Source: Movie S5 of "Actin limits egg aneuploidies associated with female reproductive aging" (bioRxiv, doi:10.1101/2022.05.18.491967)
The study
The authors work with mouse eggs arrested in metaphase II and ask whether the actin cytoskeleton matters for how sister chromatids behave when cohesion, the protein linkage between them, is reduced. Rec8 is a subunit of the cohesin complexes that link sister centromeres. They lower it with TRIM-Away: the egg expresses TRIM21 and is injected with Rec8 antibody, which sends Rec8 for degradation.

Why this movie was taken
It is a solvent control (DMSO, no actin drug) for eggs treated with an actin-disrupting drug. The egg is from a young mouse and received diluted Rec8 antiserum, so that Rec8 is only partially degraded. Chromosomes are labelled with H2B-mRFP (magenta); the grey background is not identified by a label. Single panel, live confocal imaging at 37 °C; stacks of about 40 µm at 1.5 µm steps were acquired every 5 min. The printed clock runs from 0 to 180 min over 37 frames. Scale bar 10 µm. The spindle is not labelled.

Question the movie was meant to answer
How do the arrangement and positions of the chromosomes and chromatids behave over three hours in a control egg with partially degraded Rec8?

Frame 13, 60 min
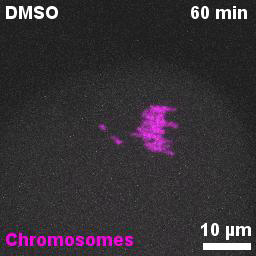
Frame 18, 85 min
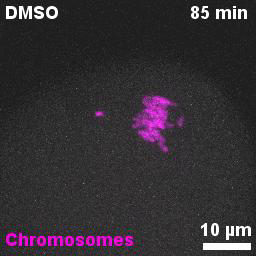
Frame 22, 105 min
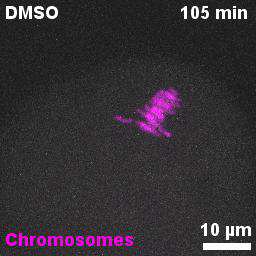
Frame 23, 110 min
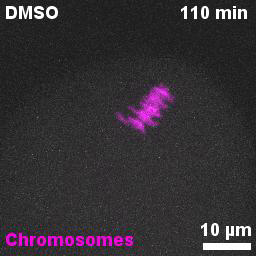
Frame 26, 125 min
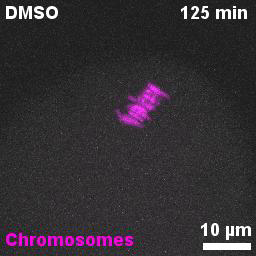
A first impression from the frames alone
The array turns while the stray does not appear to turn with it, and the return starts during that turn. Seen: between about 85 and 105 min the array and its rods tilt strongly, yet the stray stays nearly level with its old position and then moves almost straight back, reaching one end of the array rather than its middle. A body fixed to a pole about 12 µm out should swing several µm with the same turn. Inference: the spindle may have rotated away from a loosely held chromatid, so that reattachment began after release from the pole; alternatively the array tilted without the spindle.

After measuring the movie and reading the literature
Stray chromatid returns as chromosome plate tilts
In one mouse egg with weakened chromosome linkage, a chromatid that had strayed about 12 µm came back while the chromosome plate was tilting, but its path lay roughly along the tilted direction and strays in two other eggs came back without a sustained tilt, so whether the tilt released it is untested.

The test this claim most needs, the position of the spindle pole during the turn, cannot be run: this movie has no tubulin, no pole marker and no depth, and there is one event. Cause is therefore untested.

What is seen. The first reader's core geometry holds for 1 of 1 stray. Plate tilt rises from 4-18° (frames 18-19) to 30-35° (frame 22) at four thresholds and reaches about 79° by the end. The stray, 11.9 µm out, should have swung 1.9-3.5 µm at frames 19-20 if rigidly tied to the plate. Its bearing went the other way, from 8° above to 15° below horizontal, and it joined the plate's lower end. The return starts at 90-95 min, within the turn.

What changes. The "level" path is partly egg drift. It descends 20-23° relative to the egg and 34-36° relative to the plate centre, near the turned plate normal of 26-35°. The stray also becomes a rod near the arms' angle at frame 21, though not at frame 20. A chromatid sliding along an outer fibre of a broad, turned spindle would look like this (inference). The paper's matching still, apparently rotated upright, shows a rod parallel to the axis and level with the plate's lower end.

What other movies say. I counted disappearances of stray bodies at 5 µm or more. In three other movies, 0 of 11 fell in a plate turn above 10°. Two clear long-range returns, S7's right stray and S14's left stray from about 10 µm, had changes of 2-3°. In S3 a polar stray wandered about 8 µm sideways without returning, with little net tilt, so sideways displacement does not by itself show release.

What speaks the other way. In the main movie 2 of 2 scorable disappearances fall in the turn, and a third small body merges at its onset. S6's two returns coincide with 7-8° changes, among that egg's largest. In S3, bearings followed short tilt steps, as pole-bound bodies would.

The return itself belongs to the paper's realignment class (62% in controls), repeated in the published version, PMC9858517. Figures 2, 4 and S4 were opened; none plots turning, and Fig. 2c hides it. All that is left as new is one return overlapping one turn. I judge ordinary realignment on a turning spindle likeliest (about 60%) and rotation-triggered release possible (about 9-10%). A pole marker with 3D tracking across eggs would decide.

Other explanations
A) Spindle rotated away from a loosely held chromatid, releasing it for recapture (first reader). For: no rigid swing (1 of 1), return onset in the same interval, S5 and S6 timing above. Against: path follows the turned axis; 0 of 11 scorable disappearances in S3, S7, S14 had a turn over 10°. About 10%.
B) Plate rearranged, with the spindle axis turning less or earlier. For: arms tilted before the long axis; long-axis jitter 8-9° per frame. Against: the tilt is sustained and grows to about 79°. About 17% as main cause.
C) Out-of-plane motion of spindle or stray. For: stray shape and peak change at f19-20; array minor axis narrows from 37 to 29 px by f24. Not testable in a single-plane display. About 10% alone.
D) Identity swap or noise: signal roughly conserved and four thresholds agree; about 3%.

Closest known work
Nearest, passages read: PMC9858517 (published version): single chromatids transported back to the equator in control eggs, same 62% against 31%. Left as new: only the overlap in time of one return with a plate turn.
PMC12618256 (passages read): REC8 degron eggs with chromatid scattering; no turn-linked return found.
PMC8448345 (passages read): metaphase II spindle held parallel to the cortex and rotating on activation; no chromatid return.
PMC9101661 and PMC4282051 (abstracts only): congression of polar chromosomes in mitosis by motors and attachment changes; no rotation-triggered release in the abstracts.

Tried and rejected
Circle fits to the egg rim were unstable (radius 114-153 px), so background registration was used; chained and direct estimates agree within 1 px at f22 but differ by up to 2 px in between, and f23-24 disagree by up to 8 px. Arm angle by structure tensor was noisy (coherence 0.07-0.3). A regression of stray shift on array tilt steps gave slopes 0.54 (S3), 0.86 (S7), 1.02 (S8), 1.10 (S5, 1.19 pre-turn) against 1 for strays fixed in the field; tilt jitter alone pushes these to 1, so it is not used as proof. The disappearance count excludes the S5 f13 event (two strays overlapping), S5 f2 and S3 f35, and S6 f35, where no 3-frame window exists; S6 was judged from the windows one to two frames earlier. It includes an S3 body that reappears. A small S5 body about 6 µm out at f17 that merges by f18 was found at another threshold; the smoothed change there is 10°, so it no longer counts as a return before the turn. S14's true bar is 50 px, so its distances are about 4% too large. The S5 turn after 125 min has no polar stray, so it is no test.

